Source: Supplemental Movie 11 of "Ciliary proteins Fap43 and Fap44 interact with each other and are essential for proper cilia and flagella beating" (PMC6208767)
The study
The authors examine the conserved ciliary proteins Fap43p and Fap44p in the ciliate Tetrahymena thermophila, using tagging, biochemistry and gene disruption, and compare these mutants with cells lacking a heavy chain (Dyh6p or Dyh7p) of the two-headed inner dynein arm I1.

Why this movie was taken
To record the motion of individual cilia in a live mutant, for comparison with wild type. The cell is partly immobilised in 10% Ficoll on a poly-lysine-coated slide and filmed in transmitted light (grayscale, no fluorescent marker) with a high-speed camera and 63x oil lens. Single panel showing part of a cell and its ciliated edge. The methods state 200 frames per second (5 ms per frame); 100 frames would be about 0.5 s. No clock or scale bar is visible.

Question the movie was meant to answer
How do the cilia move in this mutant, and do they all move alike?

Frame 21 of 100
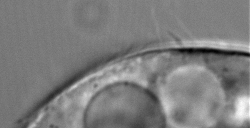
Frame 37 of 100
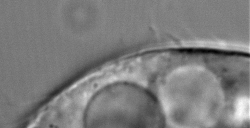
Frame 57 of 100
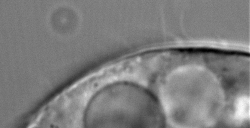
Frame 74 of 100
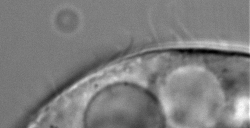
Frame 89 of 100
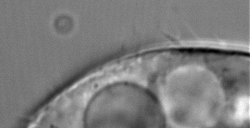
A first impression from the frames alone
Two neighbouring groups of cilia slip past each other at a uniform rate, with no sign of mutual entrainment. Seen: a lower-flank site repeats a two-step sequence. A pale upright shaft appears (frames 9, 26, 43, 60, 94; weakest in 43), then a compact dark mark at the cortex (12, 29, 46, 63, 80, 97), so the period is close to 17 frames. The flank neighbours extend at 2, 15, 28, 41, 54, 68, 81 and 94, about every 13.2 frames. The lag of the dark mark behind a flank extension grows by about 3 to 4 frames per lower-flank beat throughout. Inference: hydrodynamically coupled oscillators that fail to lock usually linger near a preferred phase and slip quickly elsewhere. An even slip suggests coupling across this boundary is very weak compared with the 20 to 25% frequency mismatch. This is stronger than saying the rates differ, because it concerns the interaction itself. The genotype is uncertain and there is no wild type here, so a mutant cause is not shown.

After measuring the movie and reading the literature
Neighbouring cilia drift apart; coupling test too weak
On one mutant Tetrahymena cell, one site beating about every 17 frames drifts steadily against three cilia that beat together every 13 frames, but half a second of film and so large a speed difference cannot show that the cilia ignore each other.

Tetrahymena cilia normally beat in travelling waves. The question is whether two patches on one mutant cell ignore each other. The decisive test, long phase records in labelled strains, cannot be run on these half-second files.

The timing claim holds for one site against three cilia in one cell. A dark mark at the base of a lower-flank cilium recurs six times, every 17.2 frames; the same kind of mark on the nearest flank cilia recurs seven times, every 13.1 frames. Flank cilia A and B stay together to 0.35 frame in 7 of 7 beats, so the method sees locking where it exists. Base tracks move continuously through each beat, arguing against aliasing. The flank phase advances by 0.32, 0.34, 0.40, 0.20 and 0.30 cycle between lower marks, close to a straight line.

Some measurements are weaker. Autocorrelation at the lower site is only 0.25 at 17 frames, near a vibrating sham patch (0.20), with no peak at 34-35. A corner site is mixed, with irregular marks, so a lower 'group' is not established.

The inference about coupling does not hold. The record covers 1.56 relative cycles. In simulations at the measured beat times, coupling of about half the mismatch or more is rejected, but a ratio of 0.3 gives slip as even as observed in 24% of runs. Coupling measured between Volvox flagella, at a spacing of a little over one cilium length, would give about 0.31, which this movie would detect only 28-60% of the time. With rates differing by 27%, such coupling could not lock them. Nor are the sites adjacent: 54 pixels separate them, against 18-20 within the trio.

Among three other movies, unequal rates are clear in one (MOESM28: about 28, 28, 19 and 36 frames), inconclusive in MOESM22, and not evident in MOESM20, where 5 of 7 sites gave 17-18 frames. Genotypes are unlabelled, so no mutant cause is assigned, and none has enough beats to test slip.

The paper says not all cilia beat identically; Figs 2 and S5 show single cilia, without rate or phase. Nearest known result: CFAP91-KO Tetrahymena, whose neighbouring cilia lose metachrony. Linear drift of detuned flagella is known in Volvox, as are locked groups with boundaries.

Verdict: a real drift at unequal rates, a new case of a known kind. 'No entrainment' is true only as absence of locking; 'very weak coupling' is untested.

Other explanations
1. Real near-absence of coupling across the gap (broken cortical or fluid link), about 10%: allowed, not distinguished from normal weak coupling. 2. Several cilia mimic one 17-frame rhythm, about 10%: against, the mark recurs at one place with a moving base track in 6 of 6 beats; for, two pale shafts at frames 25-26, two extra bumps, no autocorrelation peak at 34-35 and an irregular corner site. 3. Aliasing or vibration (4-frame pattern in sham patches), under 3% for the timed marks: base tracks move continuously through each beat. 4. Weak phase modulation or 4:3 locking (ratio 1.315): cannot be tested with 1.56 relative cycles. 5. Attachment or Ficoll slowing cilia locally: untested; shoulder cilia at arc 160-220 are also slow and irregular.

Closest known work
Nearest: PMC9776847 (opened), Tetrahymena CFAP91-KO, neighbouring cilia frequently behave differently and lose metachrony; 4-16 Hz against about 42 Hz in wild type. Same: unequal, uncoordinated neighbours. Differs: another gene; no pairwise slip in the passages read. PMC4113993 (opened): Volvox flagella, phase difference 'drifts approximately linearly' at wide spacing (L about 2 and above), slips or locks when closer. Same: even drift of detuned oscillators. Differs: two cells on pipettes, 8% mismatch. PMC4528573 (opened): Volvox colonies, phase-locked groups of different frequency with recurrent phase defects. PMC3973360 (opened): Chlamydomonas slips and drifts between two flagella of one cell. PMC6208767 is the source. Left as new: only the phase measurement of one such pair on one ciliate cell.

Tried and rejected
A leave-one-out image template on flank extensions gave the same 13.1-frame period but mixed landmarks, so the base mark was used. Per-pixel dominant-frequency maps of the other movies were swamped by flicker and drift, so kymograph autocorrelation was used. The corner site as proof of a lower group was dropped (irregular marks). MOESM22 was dropped as a clear repeat (r at sham level). 4:3 locking was not pursued. The first Adler test on template timings gave a tighter limit (ratio 0.4, P about 0.03), superseded by same-landmark timings.

